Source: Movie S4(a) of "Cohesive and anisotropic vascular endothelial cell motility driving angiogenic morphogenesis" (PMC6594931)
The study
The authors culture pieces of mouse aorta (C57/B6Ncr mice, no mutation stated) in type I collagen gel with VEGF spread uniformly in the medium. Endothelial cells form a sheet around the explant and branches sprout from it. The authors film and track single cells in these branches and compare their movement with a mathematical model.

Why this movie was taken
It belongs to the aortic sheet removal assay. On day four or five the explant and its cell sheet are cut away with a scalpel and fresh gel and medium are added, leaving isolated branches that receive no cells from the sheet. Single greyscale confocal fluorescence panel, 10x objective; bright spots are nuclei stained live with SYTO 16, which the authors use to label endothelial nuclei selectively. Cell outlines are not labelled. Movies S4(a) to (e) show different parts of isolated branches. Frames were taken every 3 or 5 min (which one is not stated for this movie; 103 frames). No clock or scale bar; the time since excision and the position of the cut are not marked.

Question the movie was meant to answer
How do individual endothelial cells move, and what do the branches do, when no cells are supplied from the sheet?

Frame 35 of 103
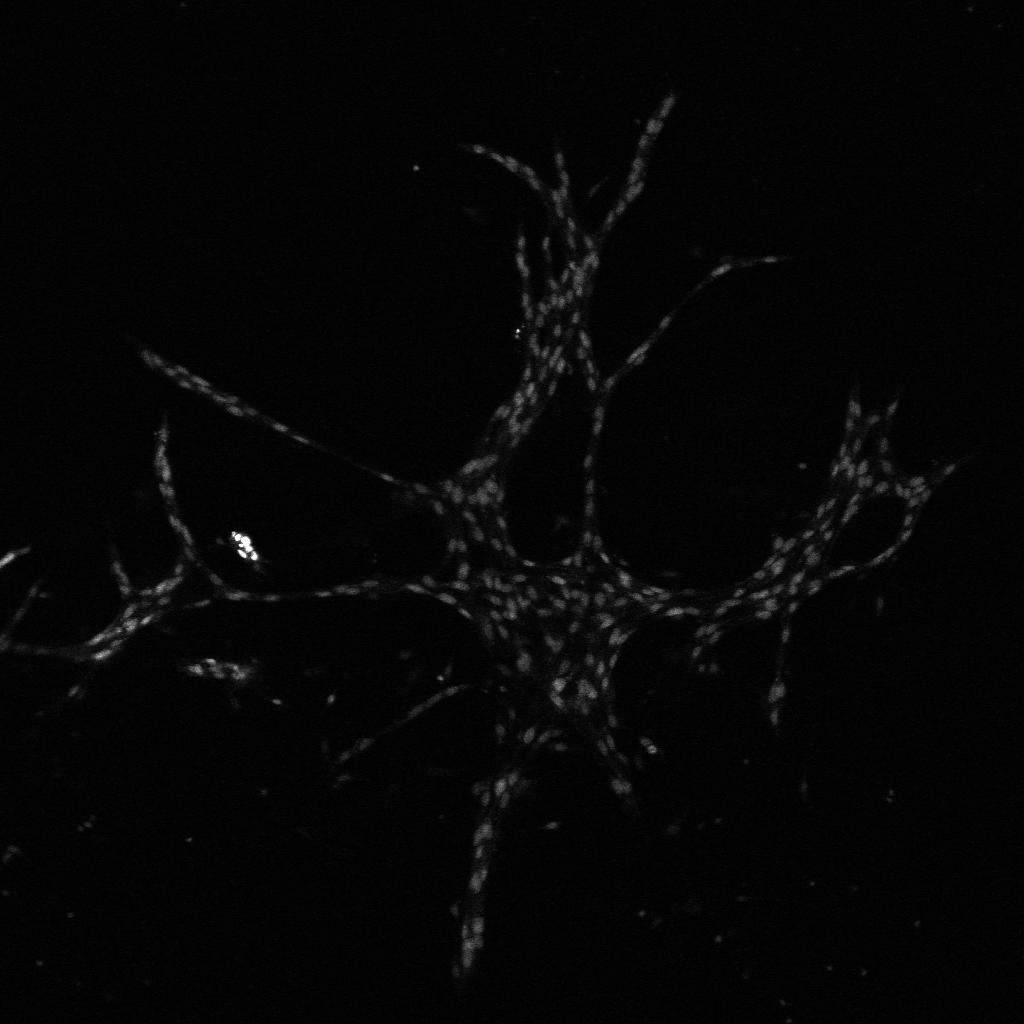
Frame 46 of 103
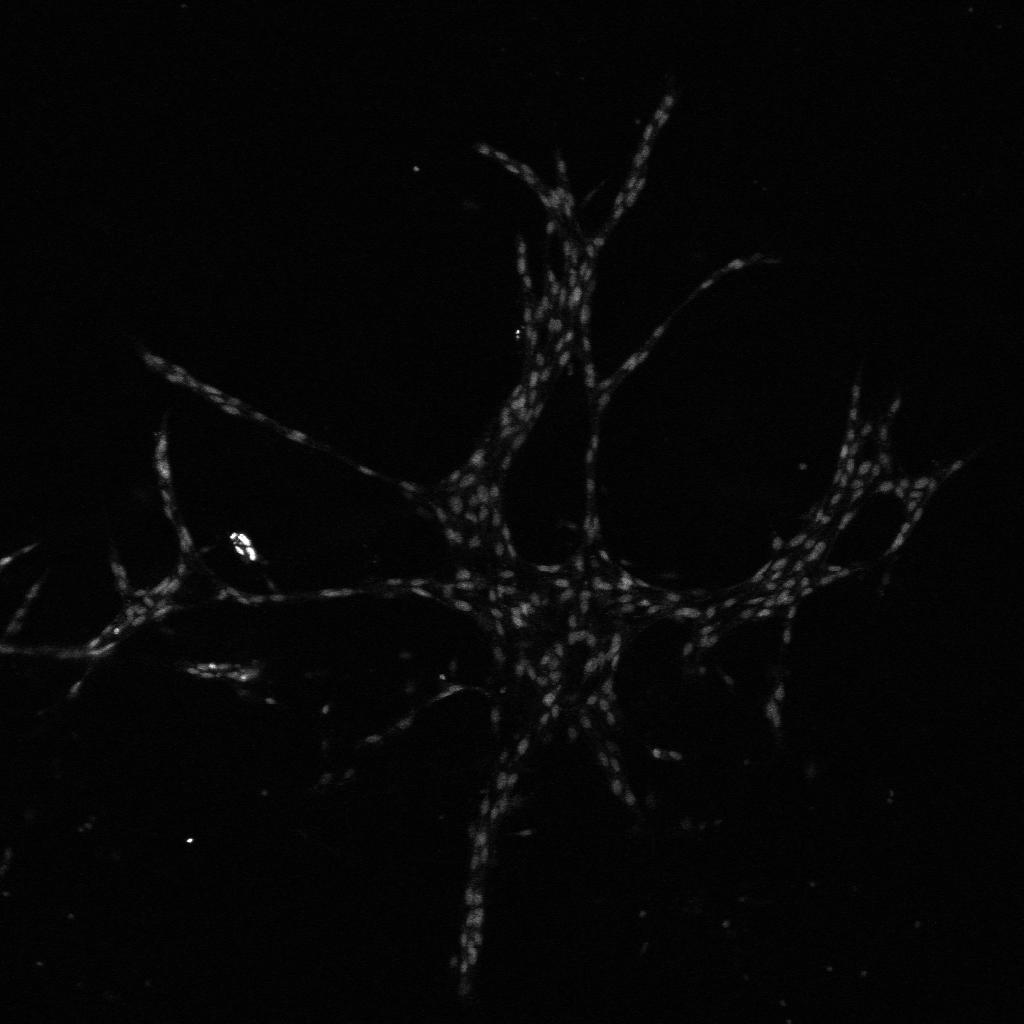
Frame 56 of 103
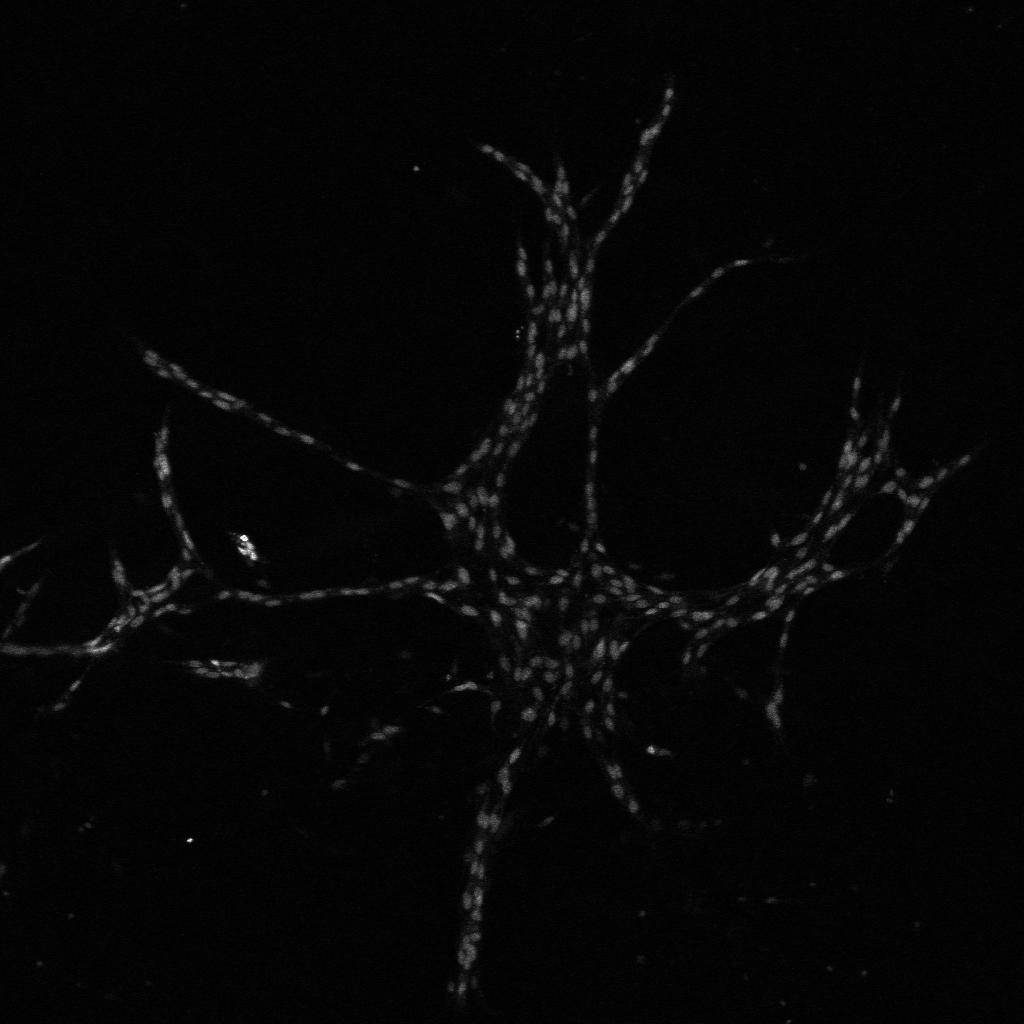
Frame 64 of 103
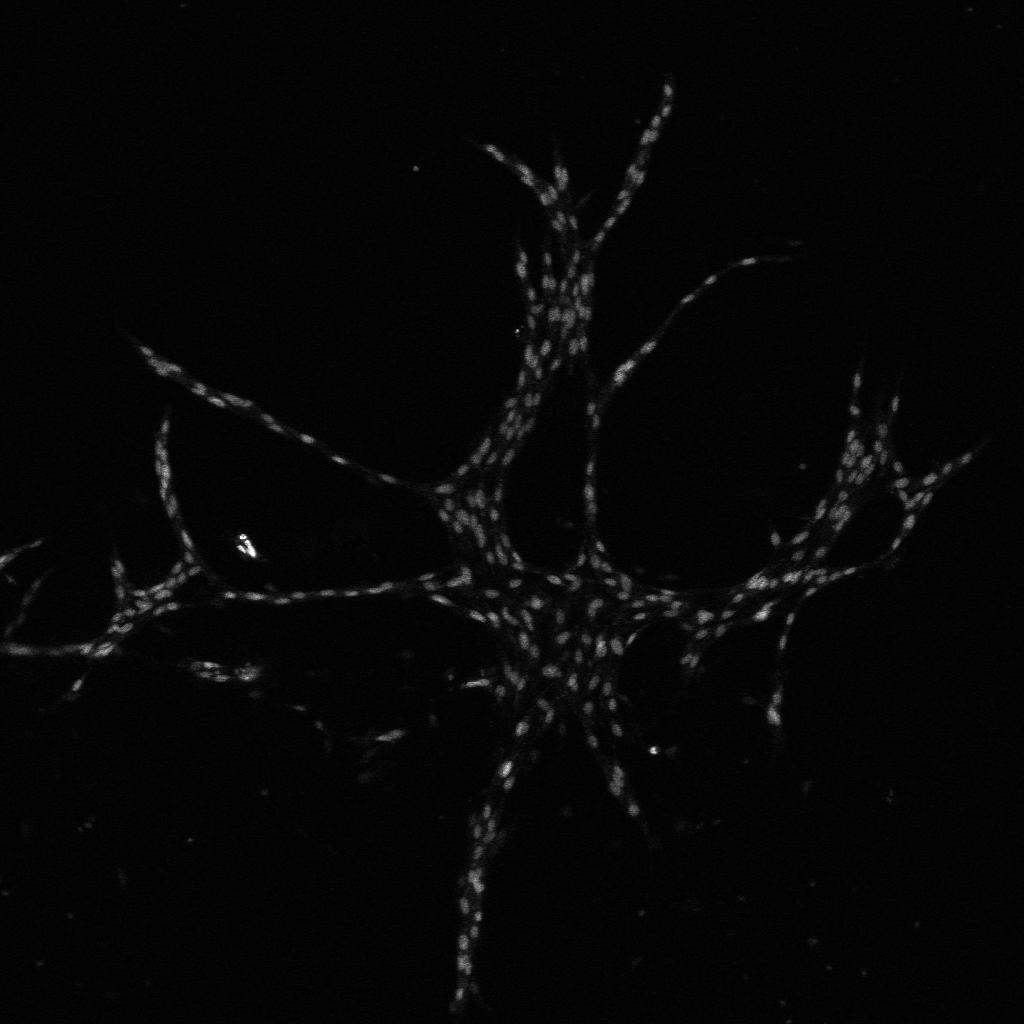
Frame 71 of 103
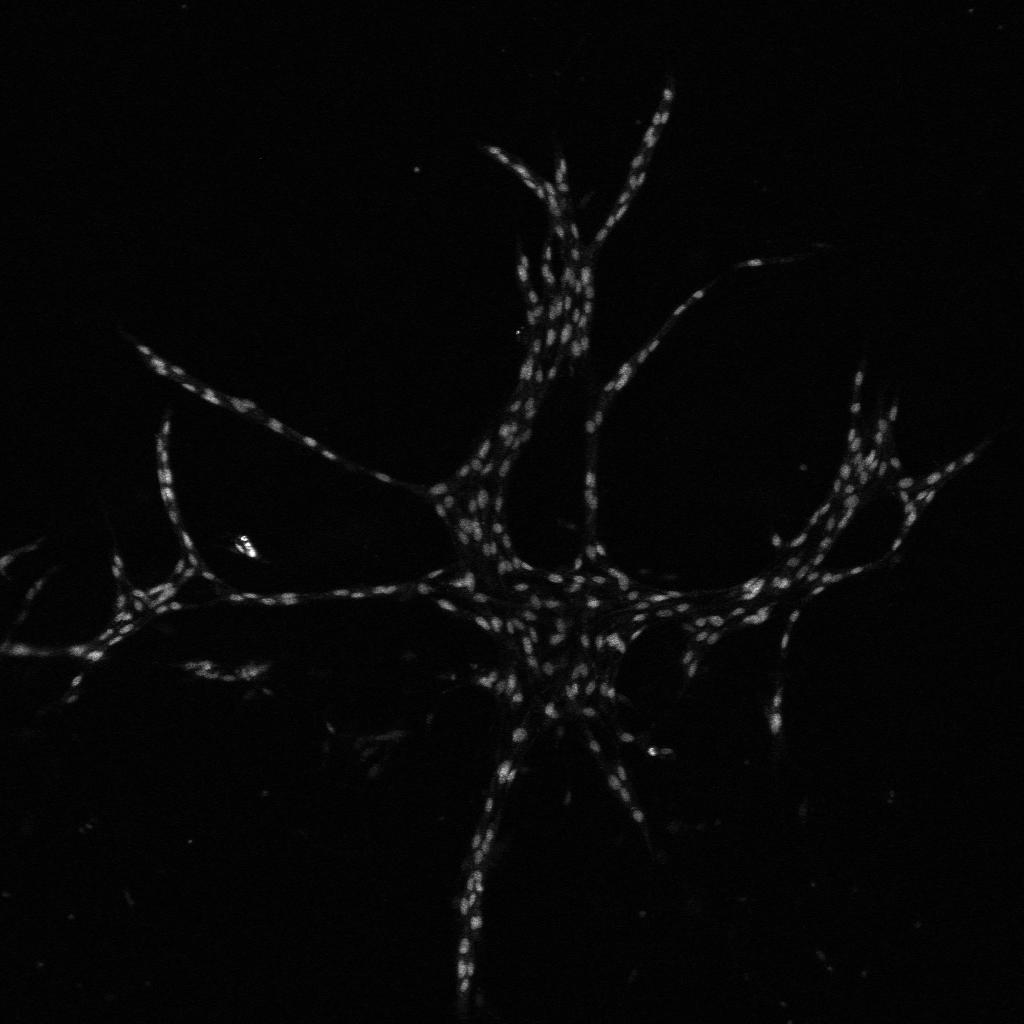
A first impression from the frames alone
A dim cell appears to leave a retracting sprout, cross open gel and reach the tip of a neighbouring branch. Seen: as the stub pulls in (about frames 33-41), a small dim body separates from its end. It appears progressively closer to the neighbouring tip (about frames 41, 47, 53, 56) and lies beside that tip's nuclei near frames 64-68, after which it is not separately visible. Inference: a single cell may transfer between branches through the matrix, a supply route that needs neither the sheet nor a shared cord. The notes describe only exchange along cords. The body is dim, so it may be non-endothelial, out of focus, or more than one object.

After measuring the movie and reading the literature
A roaming gel cell brushes past two sprouts
A single faint cell seems to move from one blood-vessel sprout to the next, but followed over the whole film it started loose in the gel, met the first sprout, vanished against the second sprout's tip, and a similar cell then came out on the far side, so it was probably a wanderer passing by and not a new recruit.

What cannot be tested comes first: the movie has no depth information and no cell-type marker, and the cell is hidden for five frames. Its contacts, identity and continuity at the second tip are therefore inferred. This is one event.

The question was whether a cell left one sprout, crossed open collagen and joined a neighbour, giving branches a supply that needs neither the sheet nor a shared cord.

The crossing itself is real. A small elongated nucleus can be followed in every frame from beside the stub to the side of the next tip (frames 33-70, net 69 px), well above noise, without drift or repeated frames. What comes before and after changes its meaning.

Before: it does not come from the stub. It sits alone in the gel in frames 1-18, runs about 57 px up to the stub, is linked to it by a thin thread in frames 22-31, and turns away. The stub does not shrink at that time; its lead nucleus moves outward.

After: it is not seen to stay. It merges with the tip outline at frames 70-73 and disappears. The patch on the far side, empty until frame 78, then gains a dim body at 79-80, which lingers and moves off through the gel. The two bodies overlap in size and signal, but the second is dimmer on average, so a swap, in which the first joins and another leaves, is kept at about 12%. Passage by one cell is about 80%.

Solitary gel cells appear in 3 of 3 other movies opened. In one of them, S4(b), a cell arrives from open gel, touches a tip, leaves, and reaches the edge of another branch; whether it joins is unresolved. So leaving on the far side is seen once, and joining is not shown anywhere but not excluded.

The cell moves 2-5 times faster than branch nuclei. That and its dimness suggest a non-endothelial cell, but the stain is said to select endothelium, and most gel cells in the paper's phase images look unstained. Type stays open.

The paper describes movement along branches only; the images of Fig. S3 could not be opened. Pericytes moving independently at sprouts in the same kind of explant are published (PMC6770602), so little here is new. The second tip resumed growth as the cell met it, but had also advanced earlier without it.

Endothelial plus NG2 and macrophage reporters in z-stacks would settle type, contact and fate.

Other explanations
1. Swap: the gel cell joins the second tip and another dim cell leaves, about 12%. For: 5 hidden frames, exit body dimmer, lingers beside the tip, tip advances from y 718-722 (f68-74) to 748 (f101). Against: the exit body (peak 10-28) is far dimmer than branch nuclei (median about 90-109), so it is unlikely to be one of them; no step up in nuclei.
2. An unrelated gel cell rises into focus at the exit as the first leaves focus, about 4%. For: both are dim. Against: it emerges from the tip outline at the expected time and place.
3. Transfer from stub to neighbouring branch (the reader's view), about 3%. For: thread to the stub f22-31; reaches the tip. Against: it did not begin in the stub, and a similar body leaves. A brief stay at the stub's end cannot be excluded.
4. Drift, compression or unrelated specks, about 1%. Shifts below 1 px, smooth path, elongated body with processes.
Passing at another depth without contact versus crawling on the branch cannot be separated; both fall under the best explanation.

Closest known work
PMC6770602 (opened, passages read) is nearest: live mouse aortic rings in type I collagen with NG2-labelled pericytes, which move independently of endothelial cells on sprouts. Same: explant type, gel, single cells moving independently at sprouts. Differs: identified pericytes, on the sprout; no between-sprout crossing in the passages read. Left as new: only the route of one unidentified cell from gel to one sprout, then another, and probably away.
PMC6045577 (opened, passages read): live mouse cornea; remarks on leukocyte interaction with tip cells and filopodia. Different tissue and no crossing in the passages read.
PMC6594931 (source, opened): along-branch movement only.
PMC12321763 and PMC6611798 (openings only, checks, not opened): bridging pericytes in brain; myeloid cells regulating retinal tip cells.

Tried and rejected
Automatic peak tracking lost the cell or jumped to noise; replaced by eye-placed, refined waypoints. The automatic count of moving gel objects let branch nuclei through its mask and gives no usable number, so only its projection is used. Nuclei count for a gain of one: inconclusive. My first draft called the exit body matching in size and brightness; measured, it only overlaps and is dimmer on average, so that claim and its probability were lowered. My first draft favoured a non-endothelial cell; unstained gel cells in Figs 2c and 4c weaken that, so type is left open. No absolute speeds, as pixel size and frame interval are not stated. Searches found no direct match.

